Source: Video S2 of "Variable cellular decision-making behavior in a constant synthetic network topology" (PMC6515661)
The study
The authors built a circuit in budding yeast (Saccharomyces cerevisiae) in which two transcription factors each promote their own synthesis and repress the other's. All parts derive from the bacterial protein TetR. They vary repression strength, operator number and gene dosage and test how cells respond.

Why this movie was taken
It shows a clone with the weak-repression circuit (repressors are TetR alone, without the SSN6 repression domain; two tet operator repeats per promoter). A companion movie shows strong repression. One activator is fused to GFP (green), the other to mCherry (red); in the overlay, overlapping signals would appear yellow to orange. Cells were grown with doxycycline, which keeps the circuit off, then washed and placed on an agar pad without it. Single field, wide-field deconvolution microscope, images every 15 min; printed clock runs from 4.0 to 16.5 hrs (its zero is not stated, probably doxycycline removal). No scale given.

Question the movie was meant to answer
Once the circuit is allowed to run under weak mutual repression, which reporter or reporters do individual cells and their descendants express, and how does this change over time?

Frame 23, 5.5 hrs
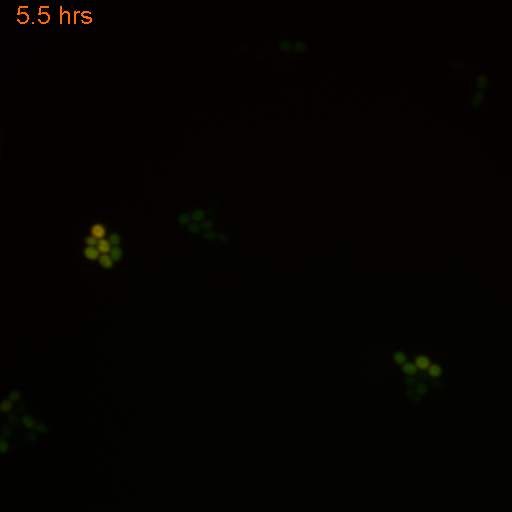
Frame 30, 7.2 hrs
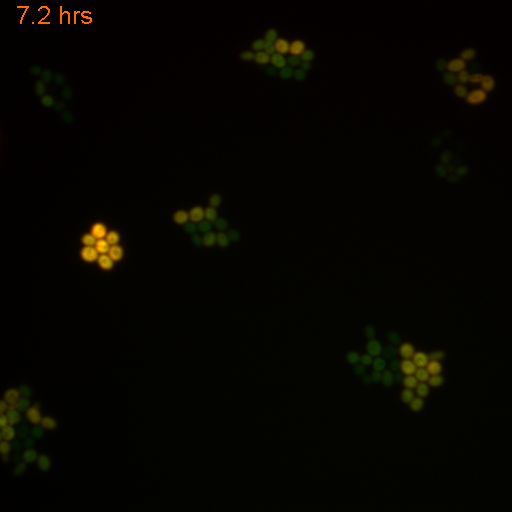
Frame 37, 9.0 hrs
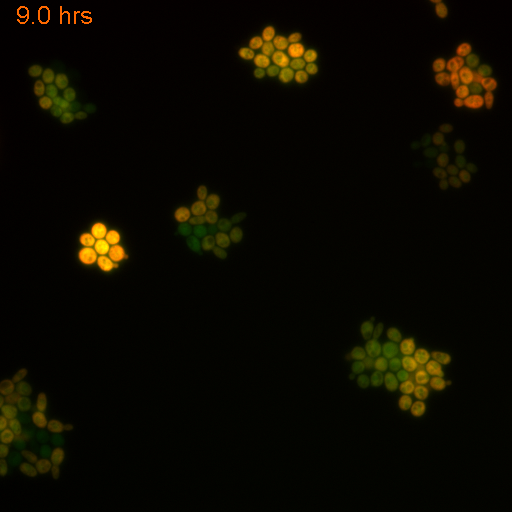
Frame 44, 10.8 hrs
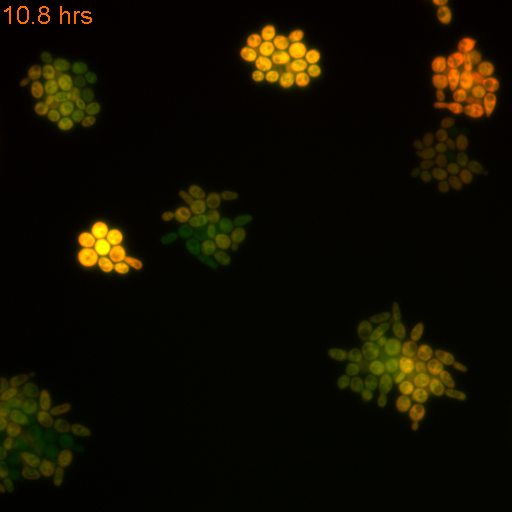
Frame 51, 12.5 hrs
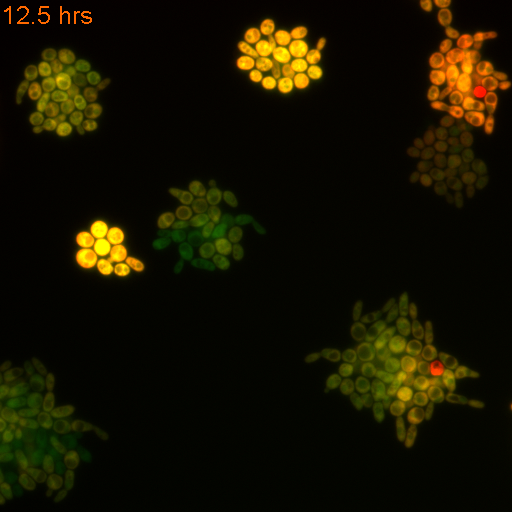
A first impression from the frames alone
Mixed lineages settle at very different total expression levels, and the level does not follow start time. Frames: the first cluster and the top cluster climb to the display ceiling in both reporters and almost stop adding cells. The lower-right lineage lights up second, at about 4.0 hrs, but stays dim and keeps budding. The top cluster starts about 1.5 hrs later than the lower-right lineage, then brightens almost as a whole between about 7.8 and 9.2 hrs. The faint group holds both reporters at very low level for hours. The background predicts GFP-only, mCherry-only or mixed states, not several heritable intensities of the mixed state. Known from other circuits: strong activators can slow growth, and slow growth reduces dilution, which can create a high-expression slow-growth state and a low-expression fast-growth state. Inference: growth feedback may add a second switch (high or low total activator) on top of the GFP/mCherry choice. Different circuit copy number or residual doxycycline could do the same.

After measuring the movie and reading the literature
Two brightest of eight sister colonies grow least
In one yeast clone with the weak-repression circuit, eight neighbouring colonies ended at graded brightness over an 8-fold range whatever their start time, and the two brightest enlarged least; differences in reporter production explain more of the spread after 9 h than dilution by growth does.

What cannot be shown comes first. No test of cause (sorting, reset, copy number, slowed growth) can be run on this movie, there is no second weak-circuit movie, and everything rests on one field with eight colonies.

The observation holds. Mean red plus green at 16.5 h runs from 41 to 344, about eightfold, with the top two underestimated by clipping. Start time does not rank with final level (rho -0.16). Colony rank is already set at 10 h (0.98). The two brightest colonies enlarge least after 9 h, about 2.1-fold; the third brightest grows 2.8-fold, the other five 3.8-4.3-fold. That is 2 of 8, not a general law: growth and level correlate below p=0.05 in 2 of 7 windows, and in 0 of 7 once those two are left out. Two details were wrong: the top colony brightens steadily rather than jumping at 7.8-9.2 h, and in three dim colonies mCherry falls instead of settling.

The first reader proposed a second high/low switch made by growth feedback. I call that partly supported. Levels look graded, and the paper's flow plot for a sample weak-repression clone shows one continuous double-positive streak, although some other weak clones show two clouds. Letting only growth differ from 9 h onward gives a 1.6-fold GFP spread; only production, 2.9-fold; the observed spread is 6.3-fold. Production thus counts for more than dilution, yet neither suffices alone. Part of the spread was already present at 9 h, and started at 11 h the existing level counts about as much as production. Earlier dilution could not be tested.

Net production in the first hours after lighting ranks the final levels (0.95; 0.89 without the top two), though level is partly accumulated production, and thicker cells may flatter the first cluster. That cluster appears to have multiplied before it lit (rough counts) and then stalled at seven cells. With the known toxicity of VP16-type tet activators in yeast, strong output slowing the cell is the likeliest story, but it is inferred. Against it, other colonies passed the same brightness and kept growing. Copy-number differences between lineages remain open.

The strong-repression movie gives mixed evidence: small GFP-high groups barely divide, a large GFP colony grows.

The paper shows this field and the flow spread but does not discuss lineage level or growth; its weak-repression simulation has no growth term. Slow-growing high expressors and growth-feedback states are known. What remains is a modest new example in a two-activator circuit.

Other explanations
1. Growth feedback as a second, discrete high/low switch (first reader): about 0.15. For: A and T are the two brightest and slowest of 8. Against: graded levels; one continuous double-positive streak in the paper's sample weak clone; growth alone gives 1.6-1.7-fold. Not excluded: slow growth raising synthesis, or early dilution before 9 h; some weak clones in Fig S1 do show two clouds.

2. Copy number or mutation differing among cells of the clone: about 0.2. For: brightness rank is stable from 10 h (rho 0.98); copy number alters profiles between clones and in the weak-repression model. Against: the paper calls cells within a colony genotypically identical, and C shows yellow and green sectors within one colony, though the founder group could have been two cells. Untested.

3. Slow or aged founder first, which then accumulates protein: about 0.12. For: A's cells are large. Against: A multiplied before lighting (rough counts); growth alone is too weak after 9 h.

4. Residual doxycycline: about 0.03. Might delay onset, but onset does not rank with level and adjacent A and C differ.

5. Display, focus or cell thickness: about 0.05 as the whole cause. Clipping compresses the range and F is sharp. Thickness may inflate A, but is not expected to produce an 8-fold spread (not measured).

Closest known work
Nearest: PMC3325171 (opened by passages), Nevozhay 2012. Same: budding yeast, chromosomal tet positive-feedback circuit, VP16-type activator, high expressors divide more slowly, attributed to squelching, with cellular memory. Differs: one activator, no mutual repression, bimodal on/off. Left as new: the example in a two-activator circuit, where the double-positive colonies are graded and net production separates them more than dilution after 9 h.

PMC4562500 (opened by passages), 2015: same circuit family, slow-growing On state, selection for lower expression over long-term evolution.

PMC9518899 (opened by passages), 2022: model giving extra high-expression, slow-growth states in self-activation and toggle circuits; reports that Tan et al. found growth-driven bistability experimentally. This is the first reader's idea, in theory.

PMC10853785 (search abstract only): growth feedback and its control.

PMC6515661 (source, opened).

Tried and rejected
Automatic single-cell segmentation failed in bright clusters (A came back as one object), so sizes from it are not used. Spot sampling includes some background at frame 66 and is illustrative only. Early colony growth is unreliable (dark cells lighting up; R and L jump near 7.75 h as neighbours join the mask). Onset as predictor: no. A sudden switch in T: no. A general growth-level law: narrowed to A and T after scanning 7 windows. My first dilution estimate had no running dilution and left the 9-h level differences unassigned; it is replaced by a check, which weakens 'mostly production' to 'production more than dilution'. Bleaching: C's and L's total red is flat or falling after about 11 h while A's still rises, which fits little new mCherry plus dilution, but bleaching or protein loss was not measured.

